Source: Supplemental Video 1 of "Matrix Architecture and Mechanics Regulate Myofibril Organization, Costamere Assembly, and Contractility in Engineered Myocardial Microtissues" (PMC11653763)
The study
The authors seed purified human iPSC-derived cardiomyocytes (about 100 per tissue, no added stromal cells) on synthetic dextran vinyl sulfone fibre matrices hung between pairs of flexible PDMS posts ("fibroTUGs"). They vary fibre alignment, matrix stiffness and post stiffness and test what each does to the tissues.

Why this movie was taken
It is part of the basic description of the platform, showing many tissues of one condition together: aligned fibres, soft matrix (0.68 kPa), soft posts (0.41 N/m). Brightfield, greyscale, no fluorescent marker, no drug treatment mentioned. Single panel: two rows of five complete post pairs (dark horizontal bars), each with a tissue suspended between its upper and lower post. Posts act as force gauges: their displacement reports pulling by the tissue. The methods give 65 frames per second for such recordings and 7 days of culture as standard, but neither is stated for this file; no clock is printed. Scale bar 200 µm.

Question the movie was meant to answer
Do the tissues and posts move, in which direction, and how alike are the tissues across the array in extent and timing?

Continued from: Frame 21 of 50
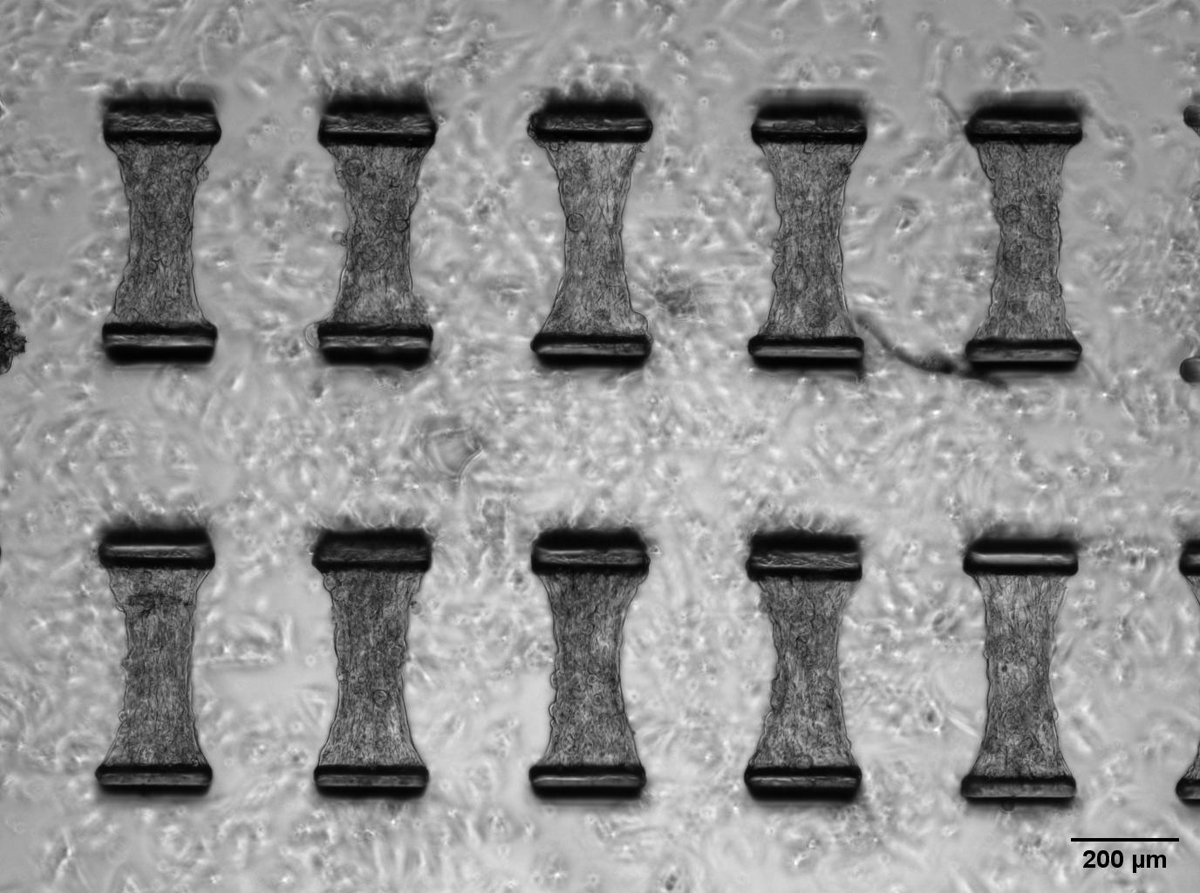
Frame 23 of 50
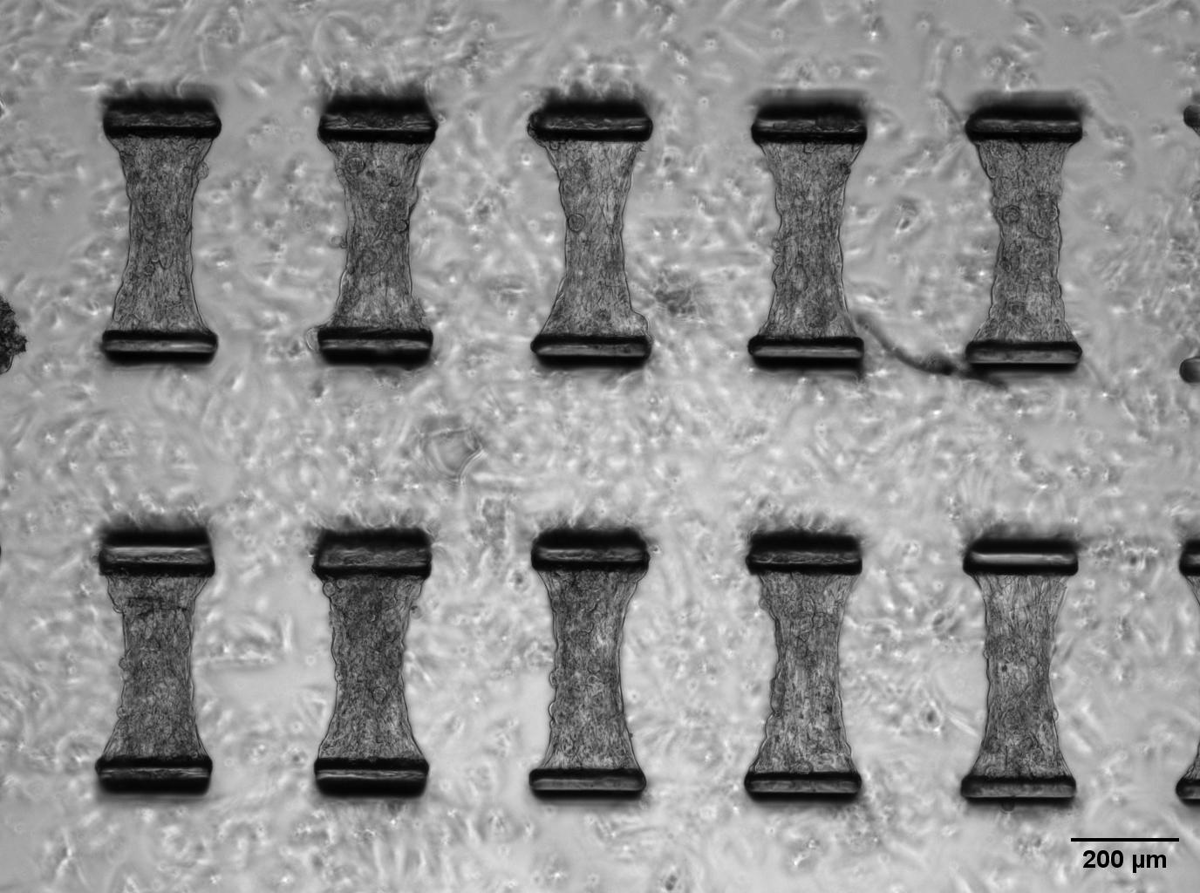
The two leftmost lower-row tissues are now contracting nearly together, taking their turn in the fourth round. The second had begun to pull one frame ago while the first was still at rest; now both bend their posts inward by roughly 11-12 µm, or about 5 µN per post. Their lengthwise grain turns darker and more mottled, probably as shortening cells bunch and thicken, since the sheets shorten without much change in waist width. The pull is as large as their twitch about six frames ago, so their contraction looks steady from beat to beat. Their near-shared timing, with the second slightly ahead, could reflect coincident phase; no tissue joins them.

The second upper-row and fourth lower-row tissues stayed shortened for another frame, then released together. The third lower-row tissue finished relaxing sooner, and the first upper-row tissue also let go, so contraction outlasts a single sample in some tissues. The fourth upper-row tissue is still at rest, consistent with its earlier habit of following the leftmost lower-row tissue.

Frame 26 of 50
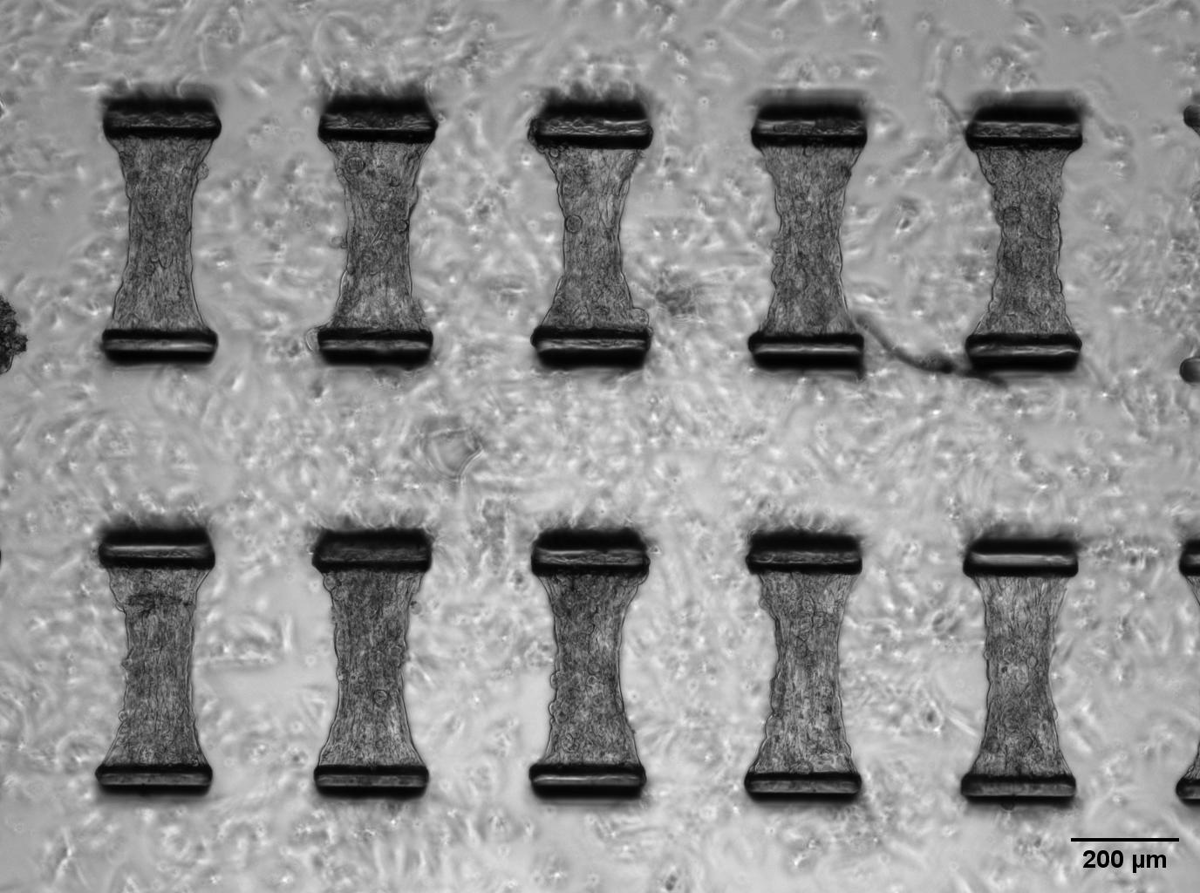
A fifth round has begun, and the tissues' relative timing is shifting, as it would if each ran on its own pacemaker. The lower right-end tissue leads again, contracting one frame ago and already released. The third and last upper-row tissues have just followed, both drawing their posts inward by about 12 µm. The first upper-row tissue, which joined them in the earlier rounds, is only just starting, so its cycle is probably slightly longer. The third lower-row tissue, which trailed the last upper-row one by nearly a frame early on, now contracts close to it. One-frame shifts alone could be sampling, but these have built up in one direction over several rounds.

Before that, the two leftmost lower-row tissues let go, the first later. The fourth upper-row tissue contracted two frames after their peak, about six and a half frames after its last beat, and is half released. The last upper-row tissue, next to it by the strand, follows by little more than one frame, whereas in the second round it trailed by nearly two. Two tissues held in step by the strand would keep a fixed lag, so this shrinkage argues against firm coupling.

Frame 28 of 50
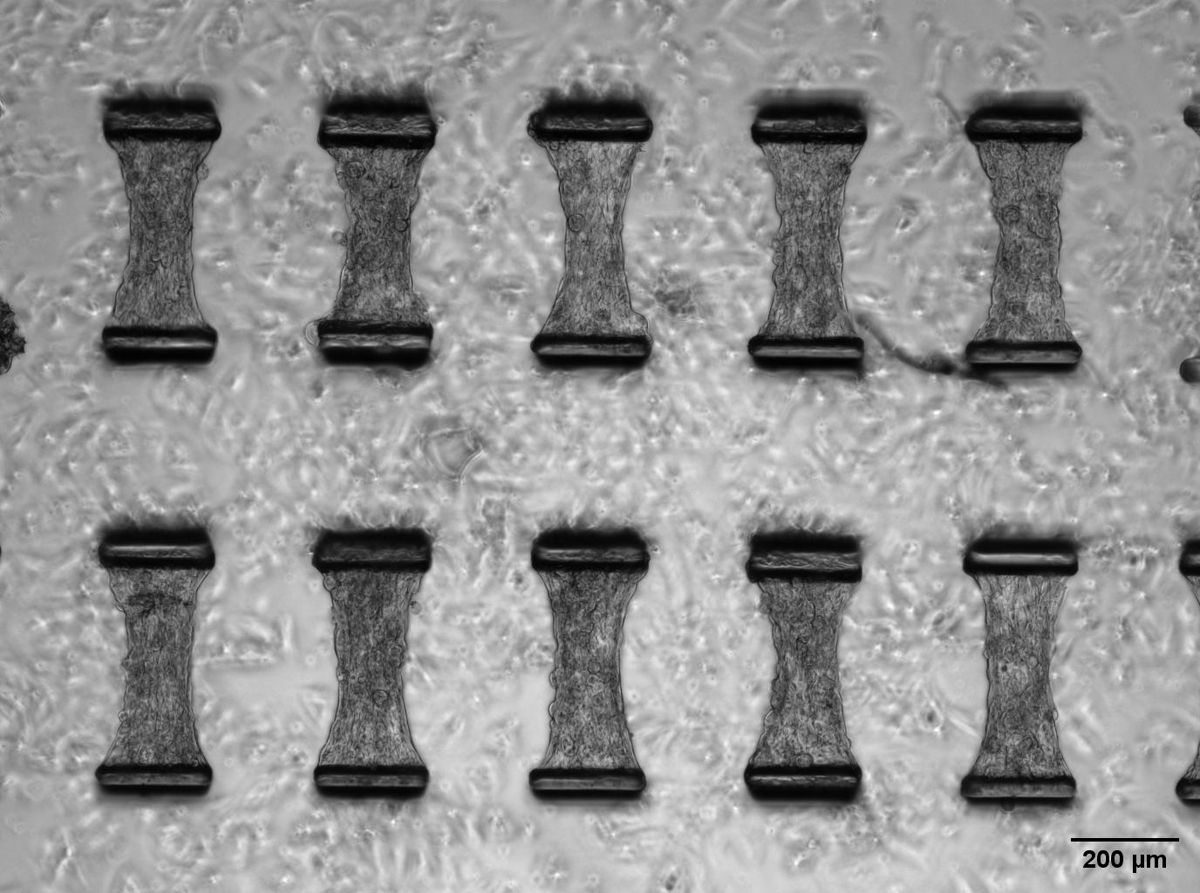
The fifth round is passing to the later tissues, and the lower row now shows two pacemakers drifting apart. The fourth lower-row tissue bends both posts inward by about 13 µm, one to two frames after the third lower-row tissue's peak; they began together and the lag has grown round by round. The third has repeated about every 6.2 frames, the fourth about every 6.5. This supports a slower intrinsic rate in the fourth and argues further against common pacing.

The first upper-row tissue peaked one frame ago, behind the third, and is about half released, so it was delayed rather than silent. The second upper-row tissue is now contracted, about six frames after its last beat. The third and last upper-row and third lower-row tissues stayed shortened for another frame, then released as the posts sprang back. The two leftmost lower-row, fourth upper-row and lower right-end tissues remain between beats.

The out-of-focus cells beneath give their fifth small twitch. They too repeat about every 6.2 frames and peak nearly with the third lower-row tissue, whereas most tissues drift against them, so the layer beats but does not set the pace for the array.

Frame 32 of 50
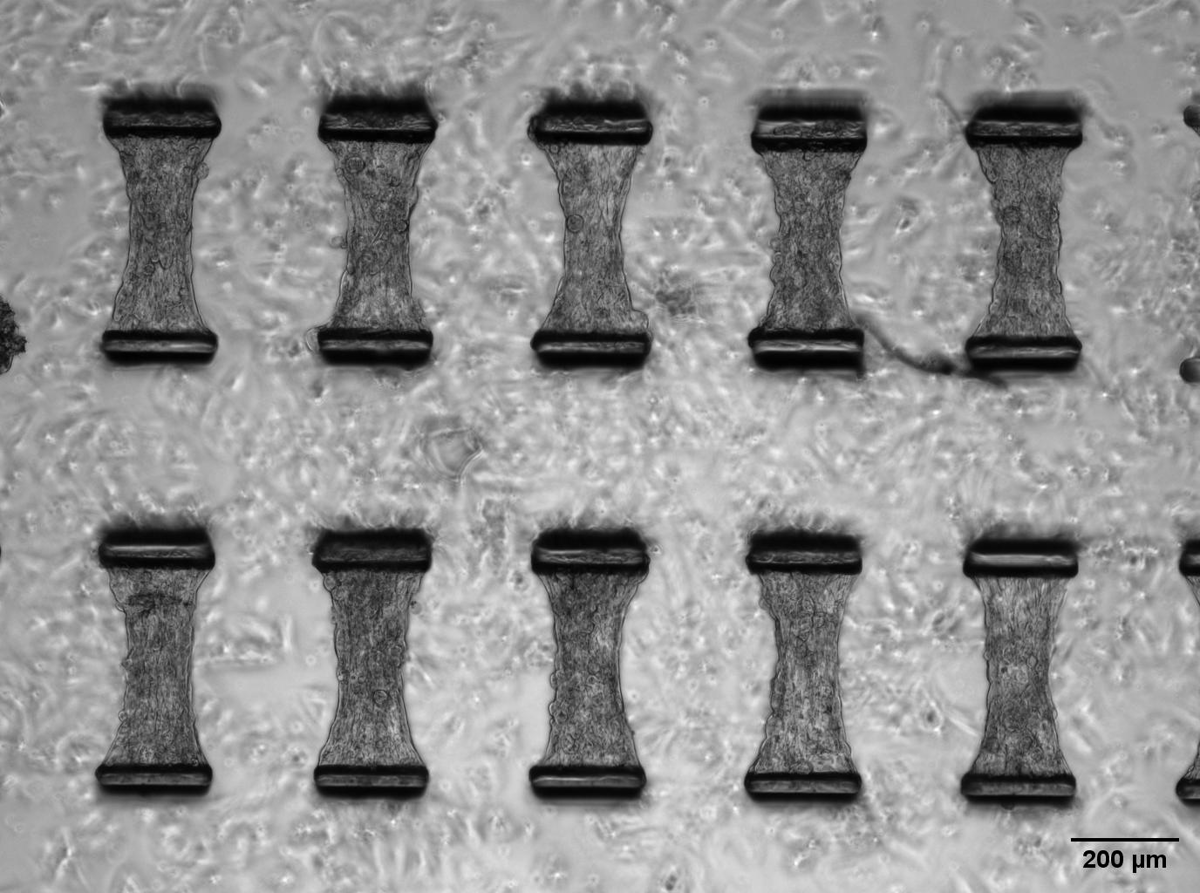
The fifth round ends and a sixth begins, with each tissue still apparently running on its own pacemaker. The second upper-row and fourth lower-row tissues release first, their bent posts springing back within one to two frames. The two leftmost lower-row tissues then shorten and recover about six frames after their last beat, again nearly together; the second starts first and lets go first, as before.

The lower right-end tissue leads the new round. One frame ago it bent both posts inward by roughly 11 µm while its sheet darkened; now it is mostly released. The fourth upper-row tissue began contracting with it and is still pulling strongly, so that frame caught these twitches at different phases. The third and last upper-row and third lower-row tissues are part-way into their contraction, six to seven frames after their previous beat; the third upper-row tissue is keeping up with the last.

The fourth and last upper-row tissues now overlap, because the last trails by only about one frame after trailing by nearly two in the second round. This steady approach fits two slightly different rates better than coupling through the strand.

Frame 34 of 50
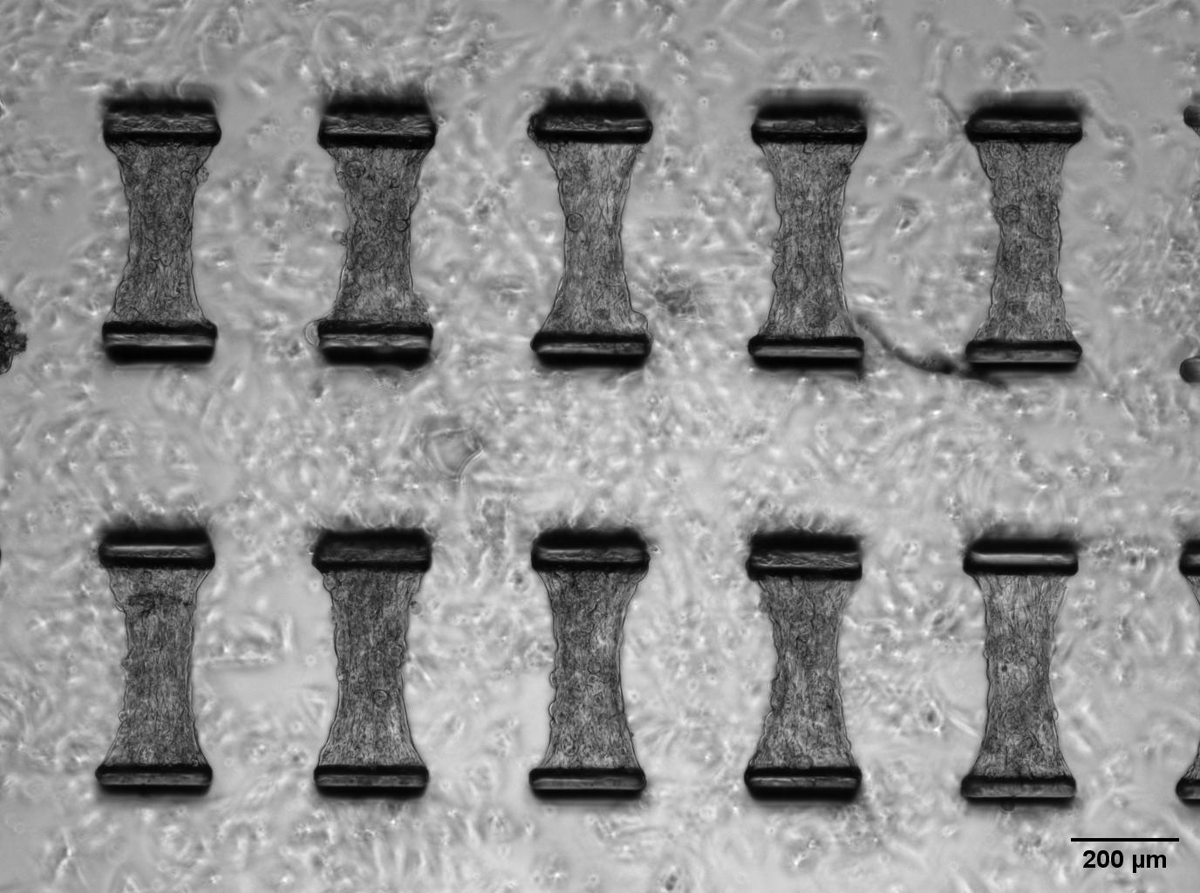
The sixth round is moving through the array in nearly the same order as the fifth, since the tissues' rates differ by only a few per cent and one cycle shifts them little. The third and last upper-row and third lower-row tissues pull hardest one frame after the previous note, and all three have largely let go by the next. The first and second upper-row and fourth lower-row tissues contract now, bending their posts inward by roughly 10-13 µm along the fibre axis.

The first upper-row tissue follows the third by about one frame, though the two beat closely together at the start. The fourth lower-row tissue was at rest when the third peaked and is not yet at full pull, so its lag has grown again towards two frames, as two independent pacemakers of slightly different rate would produce.

The fourth upper-row tissue had released when its strand-linked neighbour peaked, while the lower right-end tissue also relaxed. The two leftmost lower-row tissues stay between beats.

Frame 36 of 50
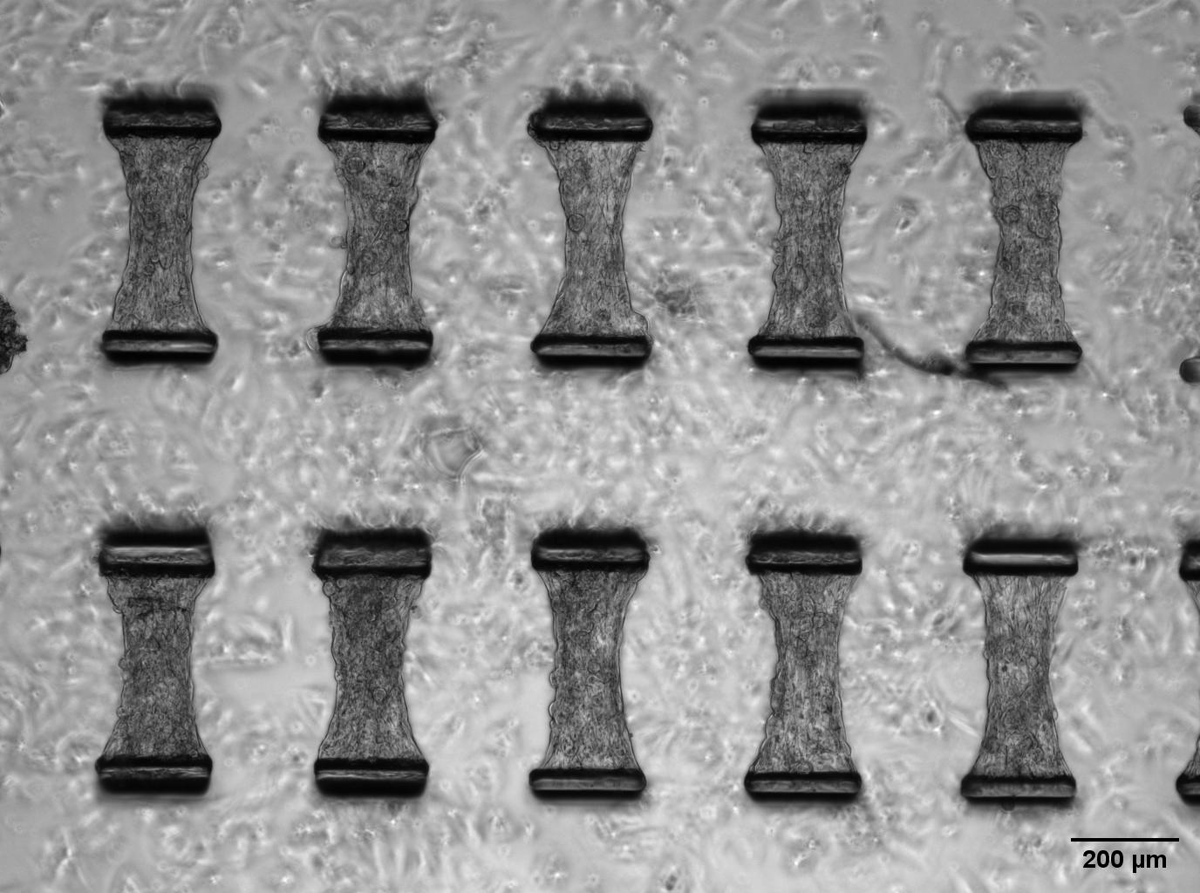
The two leftmost lower-row tissues are contracting as the sixth round closes, about six frames after their last twitch, so both pacemakers are holding their rate. Each now bends both posts inward by roughly 12-13 µm, and the lengthwise grain of the sheets breaks into darker mottling as the cells bunch up. The second tissue was already more than half shortened one frame earlier, while the first had barely begun. The two are therefore close in phase rather than exactly together, and the first tissue's later release in earlier rounds reflects later onset more than slower relaxation.

Among the tissues that were contracted before, the first upper-row one let go within a frame and the second upper-row one over about two. The fourth lower-row tissue stayed shortened for another frame, then released. Their posts have sprung back, and the remaining five tissues are between beats.

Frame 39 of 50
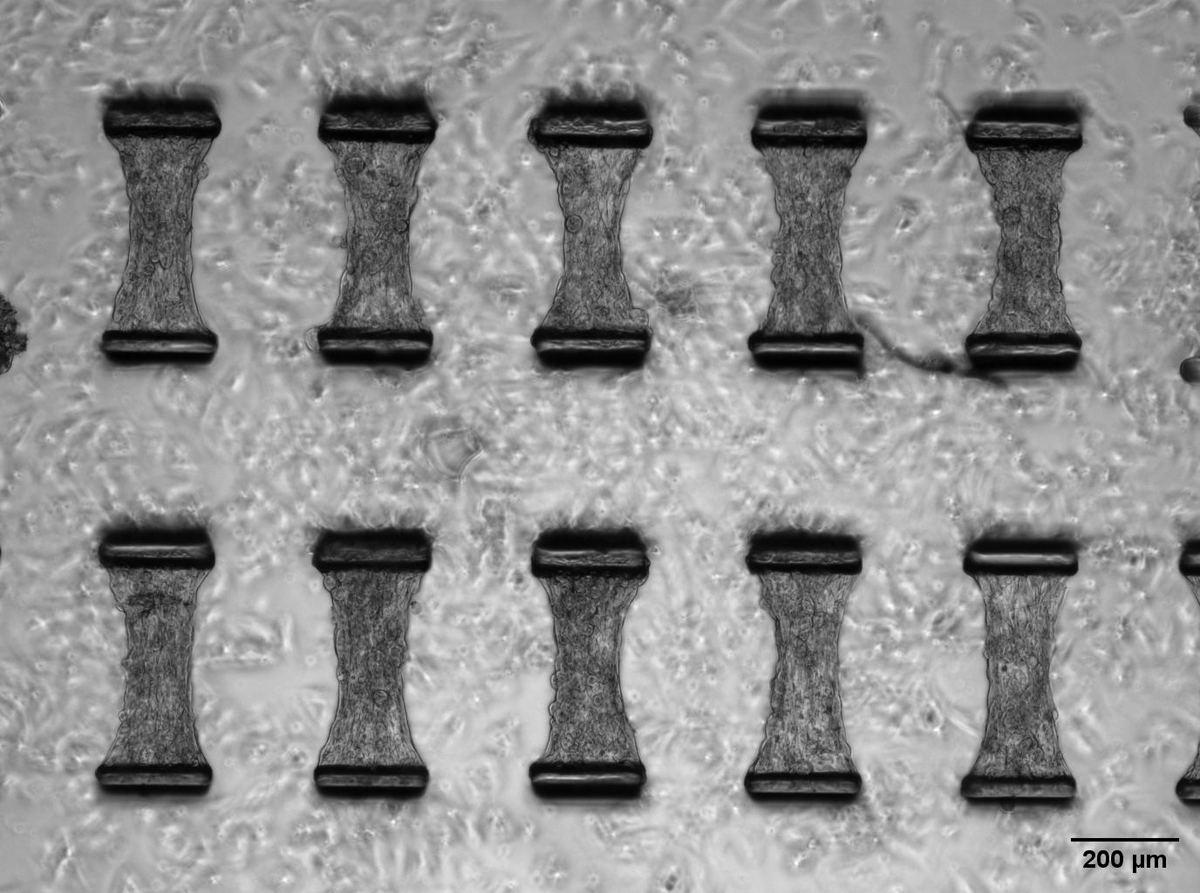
The array opens a seventh round in the familiar order, so the separate pacemakers still hold similar rates. The lower right-end tissue leads again, contracting about six frames after its last beat and half released by the next frame. The fourth upper-row tissue, which began with it last round, now follows one frame later and is half released. The third and last upper-row and third lower-row tissues then bend both posts inward by roughly 10-13 µm, six to seven frames after their previous peaks. The two leftmost lower-row tissues have relaxed, the first later; the first and second upper-row and fourth lower-row tissues are still at rest.

The last upper-row tissue now follows its strand-linked neighbour by slightly less than one frame. The lag was nearly two frames in the second round and has shortened in every round since, because the last repeats about every 6.4 frames and the fourth about every 6.5. Unlinked pairs drift by comparable amounts, so the strand shows no sign of holding these two in step.

